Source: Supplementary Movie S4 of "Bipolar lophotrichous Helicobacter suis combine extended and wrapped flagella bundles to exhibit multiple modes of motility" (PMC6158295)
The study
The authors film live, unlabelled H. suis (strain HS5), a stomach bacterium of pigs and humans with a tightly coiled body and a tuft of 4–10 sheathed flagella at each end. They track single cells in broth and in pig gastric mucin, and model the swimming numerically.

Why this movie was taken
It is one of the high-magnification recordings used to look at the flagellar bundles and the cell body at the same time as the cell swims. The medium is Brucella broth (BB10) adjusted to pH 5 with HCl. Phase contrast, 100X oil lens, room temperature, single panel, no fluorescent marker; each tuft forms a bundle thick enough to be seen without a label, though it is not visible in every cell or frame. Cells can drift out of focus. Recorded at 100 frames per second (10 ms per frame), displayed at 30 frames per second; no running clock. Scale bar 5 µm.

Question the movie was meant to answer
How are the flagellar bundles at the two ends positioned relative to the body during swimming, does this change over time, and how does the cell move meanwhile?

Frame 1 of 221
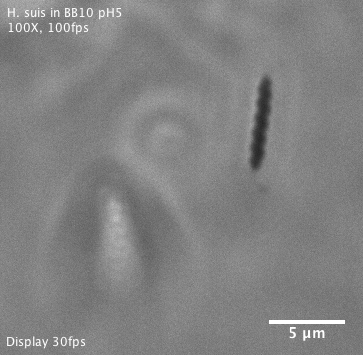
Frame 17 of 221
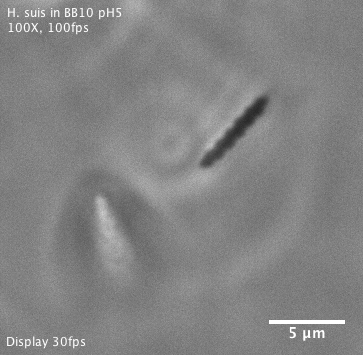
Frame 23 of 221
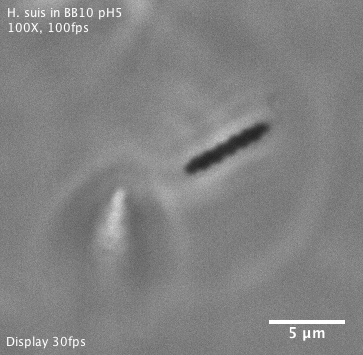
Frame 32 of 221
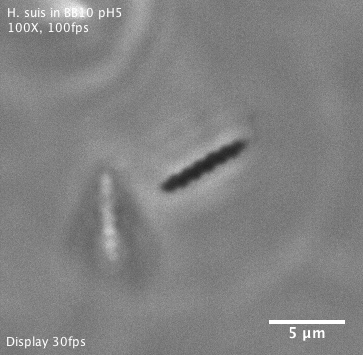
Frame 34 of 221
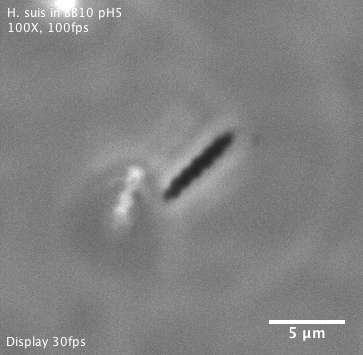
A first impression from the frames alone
The two tufts change state one at a time, passing through all four combinations. Traces beyond the poles suggest this order: both extended; only upper extended (from about 0.1 s); neither visible (from about 0.7 s); only lower extended (from about 1.2 s); both again (by about 1.9 s). Each step changes one tuft, so the cell does not swap ends in a single coordinated flip. The reversal passes through a bare-pole state lasting about 0.5 s. Mixed extended and wrapped arrangements are the expected theme of the study, but a single cell cycling through all four would be informative about how its poles are controlled. The folded states are inferred from missing traces.

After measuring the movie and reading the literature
Bacterium refolds its two tail-tufts in turn
In one filmed stomach bacterium the flagellar tufts at the two ends appear to fold and unfold one after the other, with a slow spell of about 0.4 s in which neither shows; the paper already names or shows nearly every step.

H. suis carries a propeller tuft at each end, and the two would cancel if both pushed outward. The known solution is to fold the leading tuft back around the body. The first reader proposed that this cell changes its tufts one at a time and visits all four combinations.

Two things the claim needs cannot be had here. Nothing shows where a missing tuft is: a search for a wrapped bundle beside the body was inconclusive. And independence of the poles cannot be tested with one cell and four changes.

The order of traces holds in that one cell. With the neighbour gone, only the upper tuft is seen in 23 of 26 frames (44-69); then neither in 39 of 39 (74-112); then only the lower in 40 of 46 (123-168). The tips stay sharp in the bare phase. The two ends of the cycle are weaker: both tufts appear together in 4 of 8 opening frames and in 8 of 11 frames near the end (199-209), with a defocused stretch before that. A looser detector also marked the upper pole in 20 of 34 frames at 135-168, through blur at the tip.

Movement changes with the traces. The cell swims lower pole first at 20-22 µm/s, slows to 4-11 µm/s when bare, and reverses at about frame 111, when the lower tuft begins to come out. Body roll goes one way in 54 of 58 steps before and the other way in 36-37 of 38 steps in the bare phase, if there is no aliasing.

The paper has most of this. Its caption gives EE to EW to WW. S2 and Fig 1D are frames 129-133 of this recording (noise correlation 1.00). By eye, Fig 2 runs 12, 15 and 13 match the opening, bare and final segments, with equal body length and turns in Table S1. So the authors probably scored these stretches as separate runs. Figs 3 and 4 add mucin runs and pooled speeds. None of the 4 other movies shows the cycle; one is the same footage.

The nearest outside work I opened is C. jejuni, where in viscous medium the leading filament unwraps before the trailing one wraps. Here the trailing tuft folds first. That contrast I did not find in print, but it is 1 reversal in another medium. The observation is real for this cell; a flip within a few frames is excluded for this event; independent control is untested; novelty is low.

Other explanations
(a) Tufts present but unseen in 74-112: about 10%. Against: tips sharp, 0 of 39 frames at either pole, speed, wobble and roll change. For: a loosely spread tuft may be invisible without label.
(b) One coordinated reversal programme with a slow intermediate, not two independent switches: cannot be excluded; about 40%. The steps are separated by about 0.4 s, against 131 ± 47 ms for a single transition in the paper's 8 S3 events, which rules out a flip within a few frames in this event but not coupling with delay.
(c) First step is a direct swap (lower folds as upper unfolds, frames 5-11): about 25%. For: upper seen in only 4 of 8 opening frames, faint. Against: both in 3 of 4 frames 9-12, and Fig 1B, which looks like the same frames, marks both ends E (by eye).
(d) Final both-extended state is defocus: about 20%. Against: both in 8 of 11 frames 199-209 and the upper trace swings sideways. For: weak lower trace, tilted body.

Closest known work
Nearest, opened: PMC6158295 (source): same cell, same states, as separate runs, with the first three states in order in the caption.
PMC7332011 (C. jejuni, opened, passages): labelled single flagella at each pole; in viscous medium the leading wrapped filament reverses and unwraps first, then the lagging one wraps. Same: poles change in sequence. Differs: here the extended tuft folds first and the cell passes a state with no tuft out (1 reversal, in broth).
PMC10058440 (Helicobacter review, opened, passages): repeats EW, EE, WW; no ordered cycle in those passages.
PMC5711944 (P. putida): search result only, not opened.
Murat 2015 (M. magneticum): known only from the source's description: both flagella change at reversal; pauses with both in the same state. Not opened.
Left as new: the wrap-first order and the reversed roll while still creeping forward, n = 1.

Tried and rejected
Went against the reading: lower trace scored in 22 of 31 frames 13-43 (attributed to the neighbour, read by eye); looser window scored the upper pole in 20 of 34 frames 135-168 (4 of 34 in the strict window); both tufts together in only 4 of 8 opening frames; upper seen in just 1 of 4 frames 70-73 on the strict window; 169-190 unscorable.
Defocus as the cause of the bare poles: rejected for 74-112, not for 113-118 (lower pole) or 169-190.
S2 as a repeat: rejected, same frames.
Flank maps for a wrapped bundle: inconclusive.
Still body at 122-139: overlaps the frames the paper calls an inactive extended tuft (0.17 s event); a 100 Hz alias not excluded. Roll after 140 was incoherent and not used.

